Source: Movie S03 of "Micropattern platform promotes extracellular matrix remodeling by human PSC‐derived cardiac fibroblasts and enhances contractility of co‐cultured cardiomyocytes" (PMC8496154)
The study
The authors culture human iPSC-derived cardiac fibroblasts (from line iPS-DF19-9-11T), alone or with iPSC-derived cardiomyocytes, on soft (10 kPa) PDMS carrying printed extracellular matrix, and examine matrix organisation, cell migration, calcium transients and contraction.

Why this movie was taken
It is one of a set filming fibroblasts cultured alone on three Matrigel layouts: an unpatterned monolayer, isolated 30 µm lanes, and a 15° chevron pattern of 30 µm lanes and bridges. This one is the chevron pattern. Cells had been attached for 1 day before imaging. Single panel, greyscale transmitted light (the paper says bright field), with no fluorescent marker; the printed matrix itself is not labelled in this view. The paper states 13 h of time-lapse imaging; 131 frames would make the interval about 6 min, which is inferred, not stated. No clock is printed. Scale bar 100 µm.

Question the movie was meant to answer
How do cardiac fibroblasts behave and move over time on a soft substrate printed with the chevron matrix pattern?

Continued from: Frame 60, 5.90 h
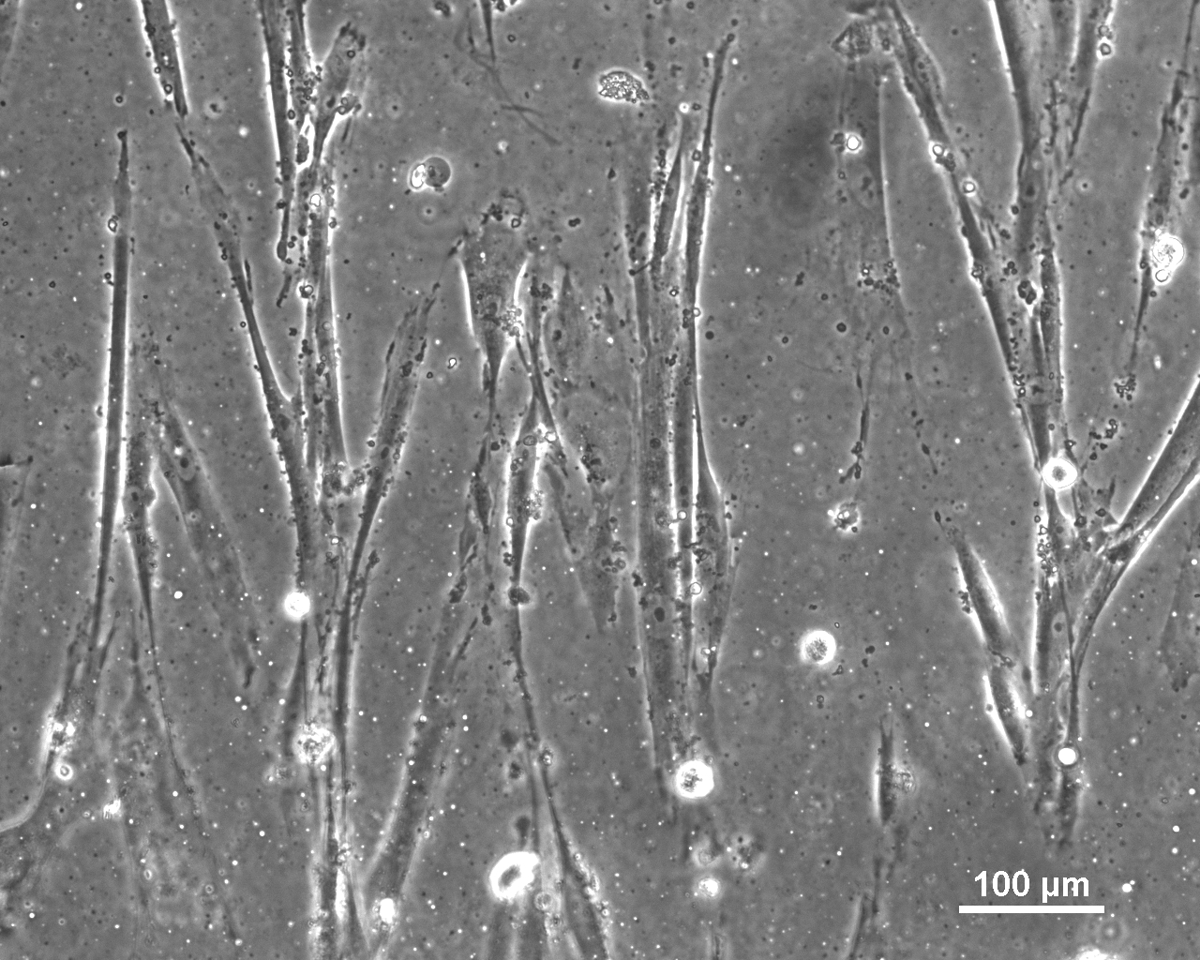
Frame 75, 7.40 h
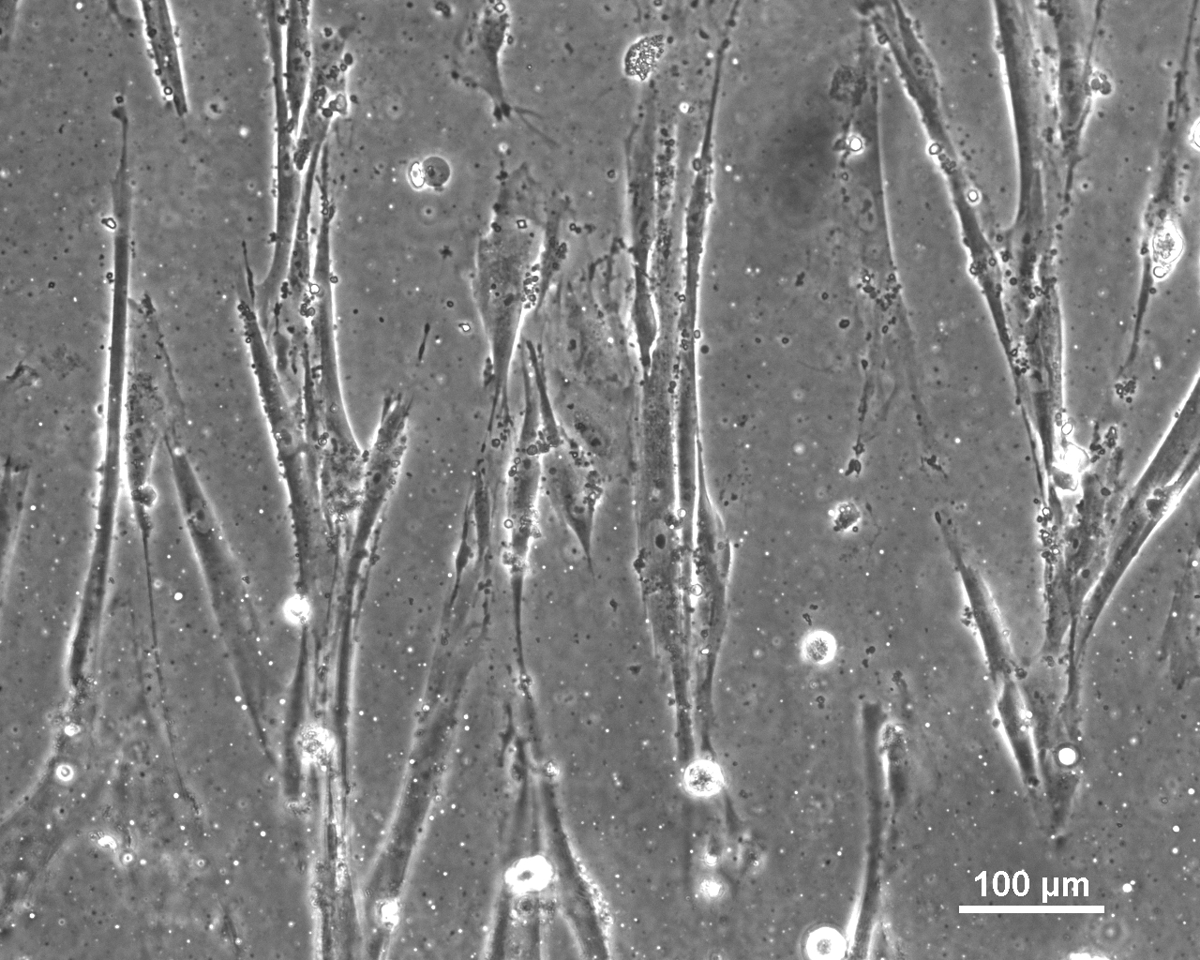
Contraction now wins over anchorage in the fork left of the central one: both diverging fibroblasts draw their free ends back toward the shared stem. The left one separates from its end-to-end neighbour by 6.2 h and shortens by about 120 µm in all, becoming blunt before a thin new tip appears. The right one holds until about 7.2 h, then retracts some 50 µm or more and leaves an isolated strand behind. Tip adhesions probably failed under myosin tension, with the strand a torn, still-anchored remnant.

Left of the scale bar, protrusion wins instead. A fibroblast coming from outside the field sends a broad, blunt front some 90 µm or more toward the apex between about 6.6 and 7.4 h, past the cell already there. A thinner process at its side extends by 6.2 h, withdraws, extends again at 7.2 h and has shrunk by 7.4 h, so footholds beside the main path look poorer. The leftmost gap cell keeps migrating, by about 45 µm.

The sphere at the rightmost junction stretches from 6.1 h, swings off the lane and returns, and at 7.0–7.4 h it shows two blebbing, rounded lobes, each with its own outline. An hour as a sphere followed by two bodies makes division the best reading, with cytokinesis probably under way during the swing; no chromosomes are visible to confirm it. The older oval remains undivided, further weakening the case for mitosis there.

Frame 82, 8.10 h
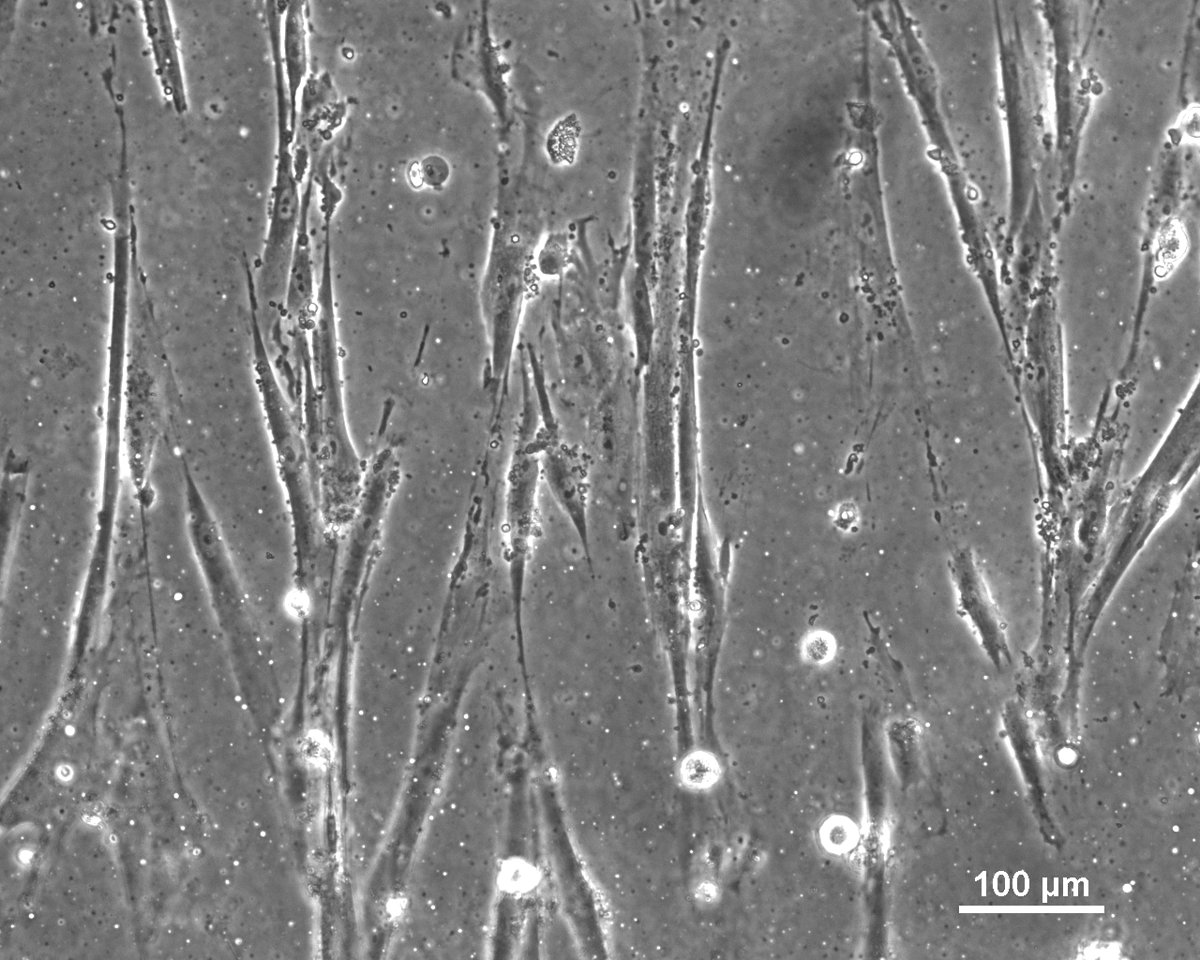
Contact now seems to set off withdrawal. The flat fibroblast's long process extends about 40 µm and meets the tip of a spindle left of the rightmost fork by about 7.8 h. Within roughly 20 min that spindle blunts and draws its tip back some 25 µm. This resembles contact inhibition of locomotion, but one encounter cannot exclude chance loss of adhesion. The spindle's other end also parts from the cell beyond it.

At the rightmost junction, the two lobes lose their phase-bright halos and flatten side by side as two dark bodies by 7.6 h, as daughters re-adhering would; crowding then hides their outlines.

Left of the scale bar, the advancing fibroblast's rear catches up. Between 7.6 and 8.1 h its granular region and a phase-bright sphere beside it move together by about 65 µm toward the apex while the front stays put, so rear adhesions probably let go under myosin pull.

At the central junction, the fan-shaped cell narrows and joins the fibroblast ahead, while a fibroblast beside it gathers into a rounded body by 8.1 h, leaving thin tails; mitotic entry or plain contraction would look alike. The right spindle in the fork to its left retracts further. The leftmost spindle's lower end thickens along an oblique curve, perhaps following a bridge. The older oval remains undivided.

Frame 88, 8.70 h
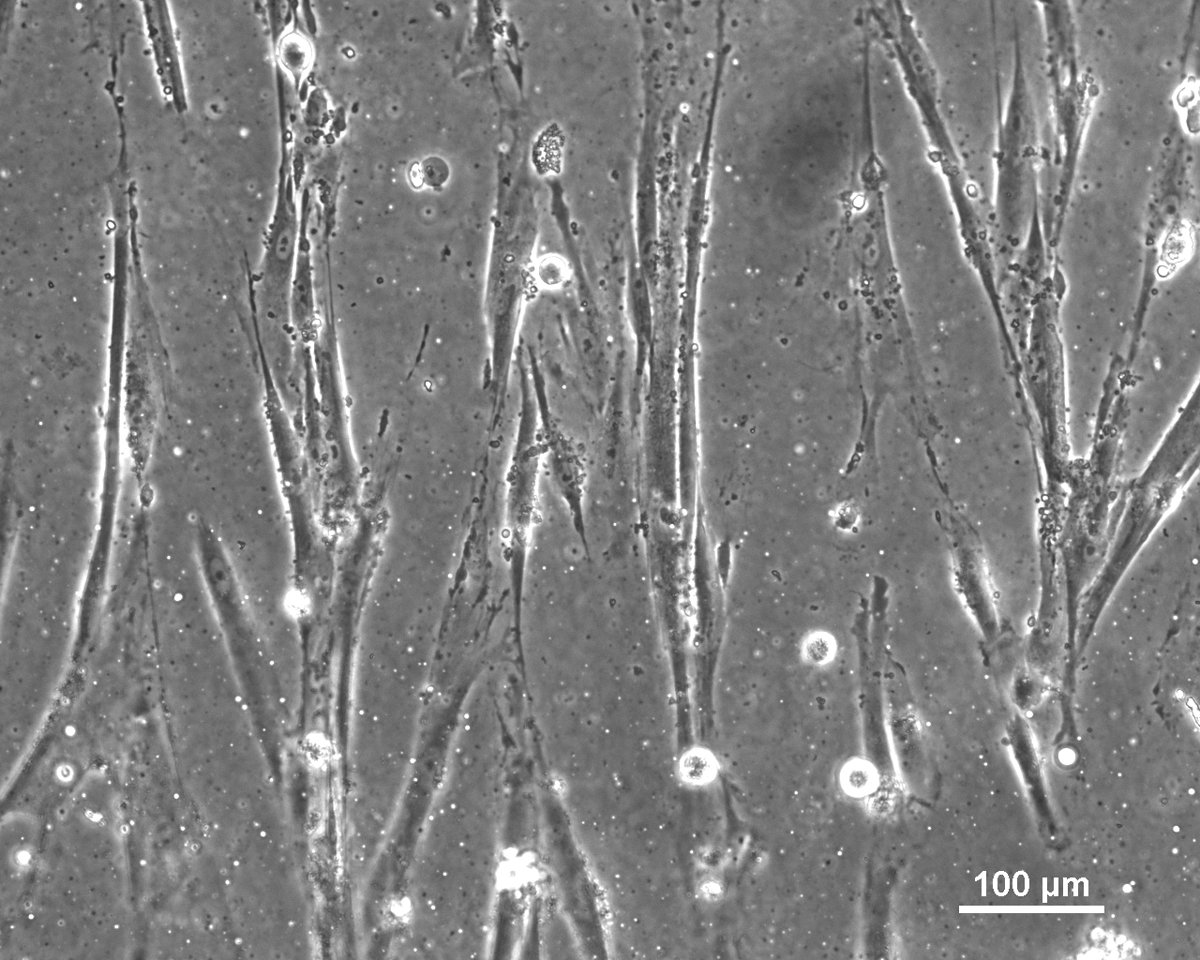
The fibroblast left of the scale bar completes a crawling step and pulls a passenger with it. Its blunt, ruffled front fills in roughly 80–95 µm toward the apex, along a path where earlier processes had failed, while its granular rear follows by about 30–40 µm and parts from the cell behind. The sphere at its side moves about 40 µm the same way as another sphere nearby stays put, so it is probably stuck to the migrating cell rather than drifting.

At the rightmost fork, a ruffling sheet leaves the shared stem from 8.2 h and reaches the gap between the two spindles, then gathers into a compact body, possibly crossing on hidden matrix. The leftmost gap cell sheds its thin tail and draws its rear in about 35–40 µm, continuing its migration.

Retraction also continues: the right spindle left of centre loses its tip at about 8.6 h, leaving fragments. Above it, a fibroblast rounds up with thin tails, plausibly for mitosis, and the one at the central junction has become a smooth sphere by 8.5 h, which fits the same reading. The older oval starts to bleb at about 8.4 h and is plainly lobed by 8.7 h. Blebbing can accompany death, respreading or a delayed exit from mitosis, so its fate stays open.

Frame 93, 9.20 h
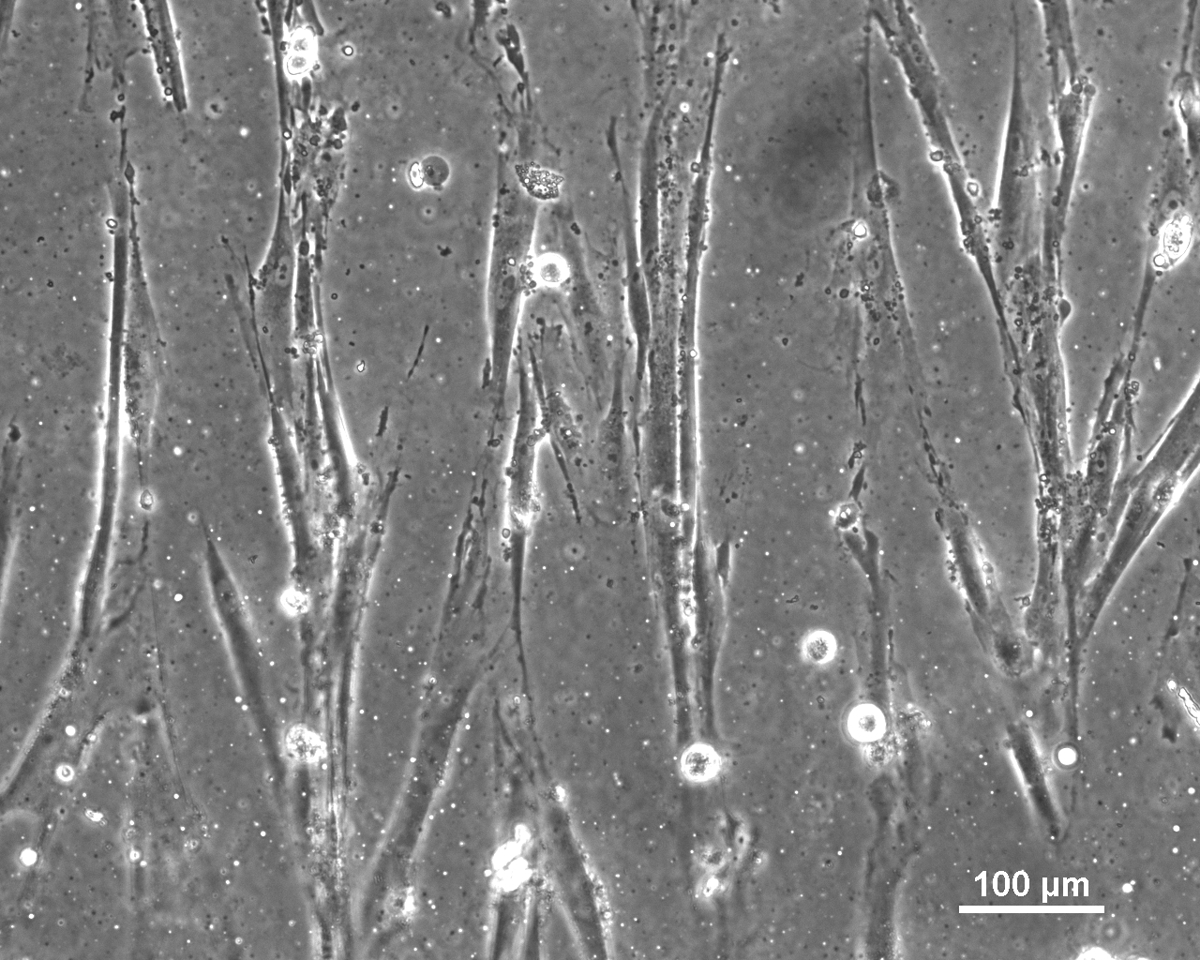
The fibroblast left of the scale bar resolves two competing fronts into one. By 8.9 h its leading end forks; the branch toward the apex lengthens and meets the phase-bright body below the next cell's tip by about 9.0 h, while the side branch withdraws by 9.2 h. One foothold probably held and the cell committed its actin growth there. End-to-end contact looks re-formed, though a tight junction between cells cannot be seen. The attached sphere moves a further 35–40 µm, and the cell behind extends into the vacated space, consistent with shared matrix or following along one track.

Left of centre, the fibroblast that rounded with thin tails elongates at about 9.0 h and shows two abutting phase-bright bodies at 9.1–9.2 h. About half an hour as a sphere and a clean split make this the clearest division so far, though the daughters have yet to respread. The sphere at the central junction has not split. The older lobed cell keeps changing outline without resolving into two.

At the rightmost fork, the compact body shifts toward the left spindle and merges with its end, so it crossed only part of the gap.

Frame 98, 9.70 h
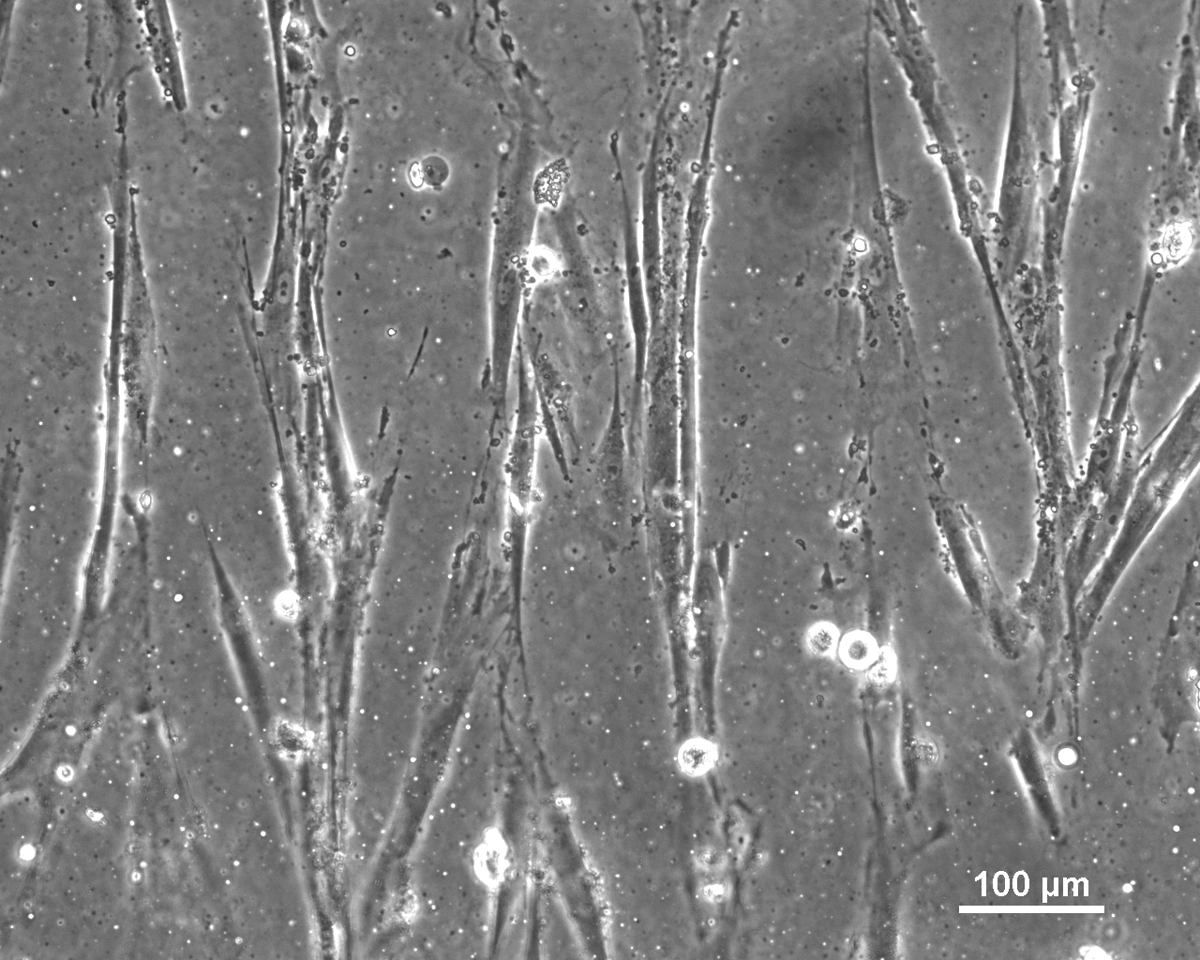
The fibroblast left of the scale bar loses its new front but keeps moving its cargo. Its contact with the phase-bright body ahead lasts until about 9.4 h. By 9.5 h the leading end has parted and swung sideways, and by 9.6–9.7 h a dark scrap lies isolated beside the lane, probably torn, still-adherent cytoplasm. My inference that this foothold committed the cell was therefore wrong. The sphere nevertheless travels about 50 µm toward the apex, over half of it in the last 6 min, and stops against the stationary sphere. Behind it the cell thins into strands, so stored tension at the rear may have released suddenly; myosin pull is inferred. The follower sends a short branch off to one side.

Left of centre, the two abutting bodies lose their halos and flatten from about 9.4 h, as daughters re-adhering would, which strengthens the case for division. Below the central bundle, a fibroblast extends a thin process to its end. The older lobed cell keeps blebbing without splitting.

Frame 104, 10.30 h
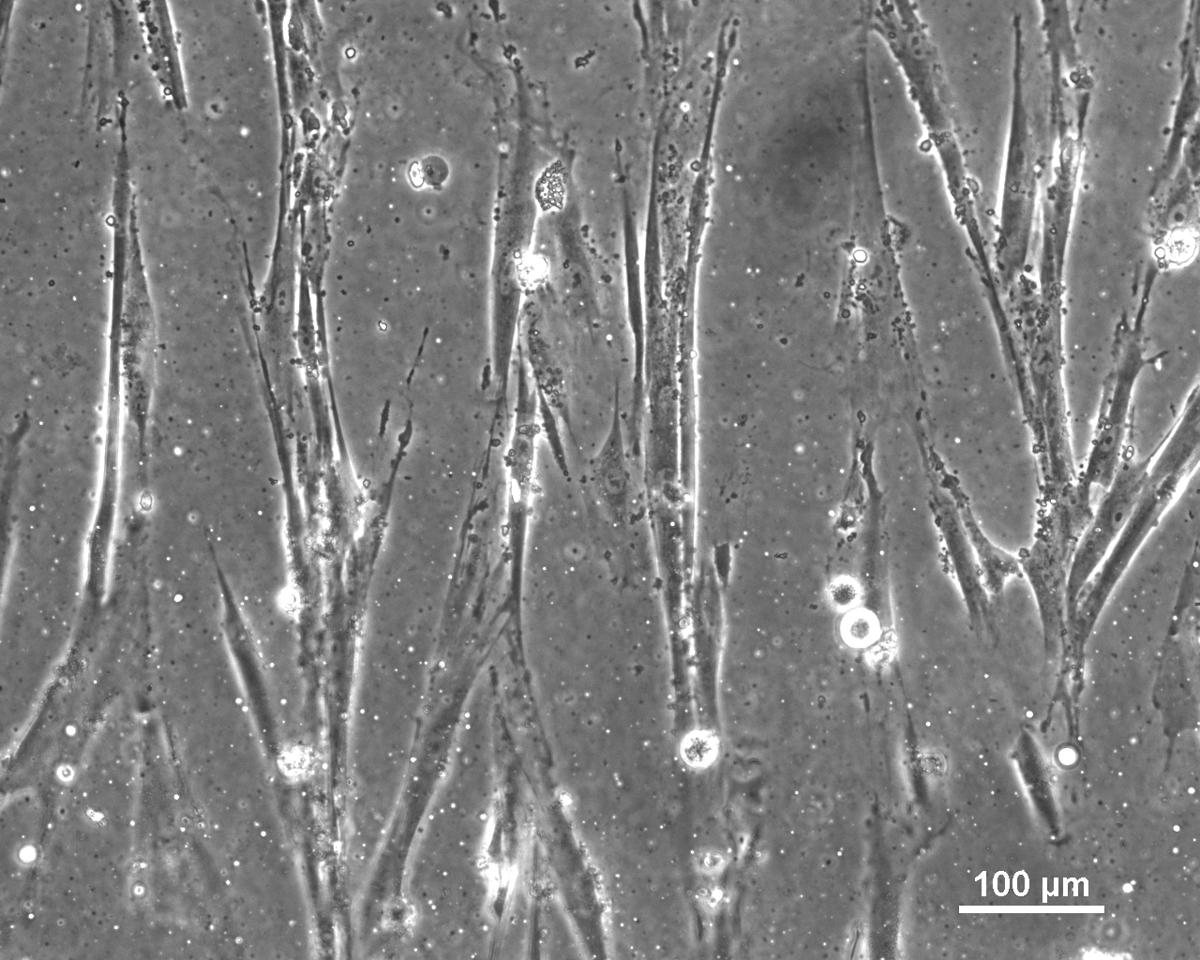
The rounded fibroblast at the central junction now divides. After more than an hour as a smooth sphere it widens at 9.8 h and by 10.0 h is two equal, touching spheres, a clear cytokinesis. The pair then overlaps into one lumpy, bright mass by 10.3 h. In other cultured cells, retraction fibres left by a rounding mother guide daughters back into her footprint (PMC7614879); the thin tails this cell left could serve that role.

The fibroblast left of the scale bar rebuilds its front after losing it. By 9.9 h a dark, tapered end has returned on the axis toward the apex, and it later lengthens, so losing one foothold did not end its polarity. The formerly stationary sphere now travels about 35 µm toward the apex and the first one about 15 µm, so both probably adhere to the migrating cell. The isolated scrap disappears by about 9.9 h.

The right spindle in the fork left of the central one regrows its tip about 40 µm alongside the strands it left, which may mark matrix it can still grip. At the rightmost fork, the left spindle's lower end withdraws while a concave cell edge now joins it to the stem, the shape expected of a sheet under tension between adhesions.

The older lobed cell elongates from 10.0 h, and at 10.3 h dark ends spread both ways from a bright knot. It is alive and re-adhering; one cell or two end to end cannot be told.

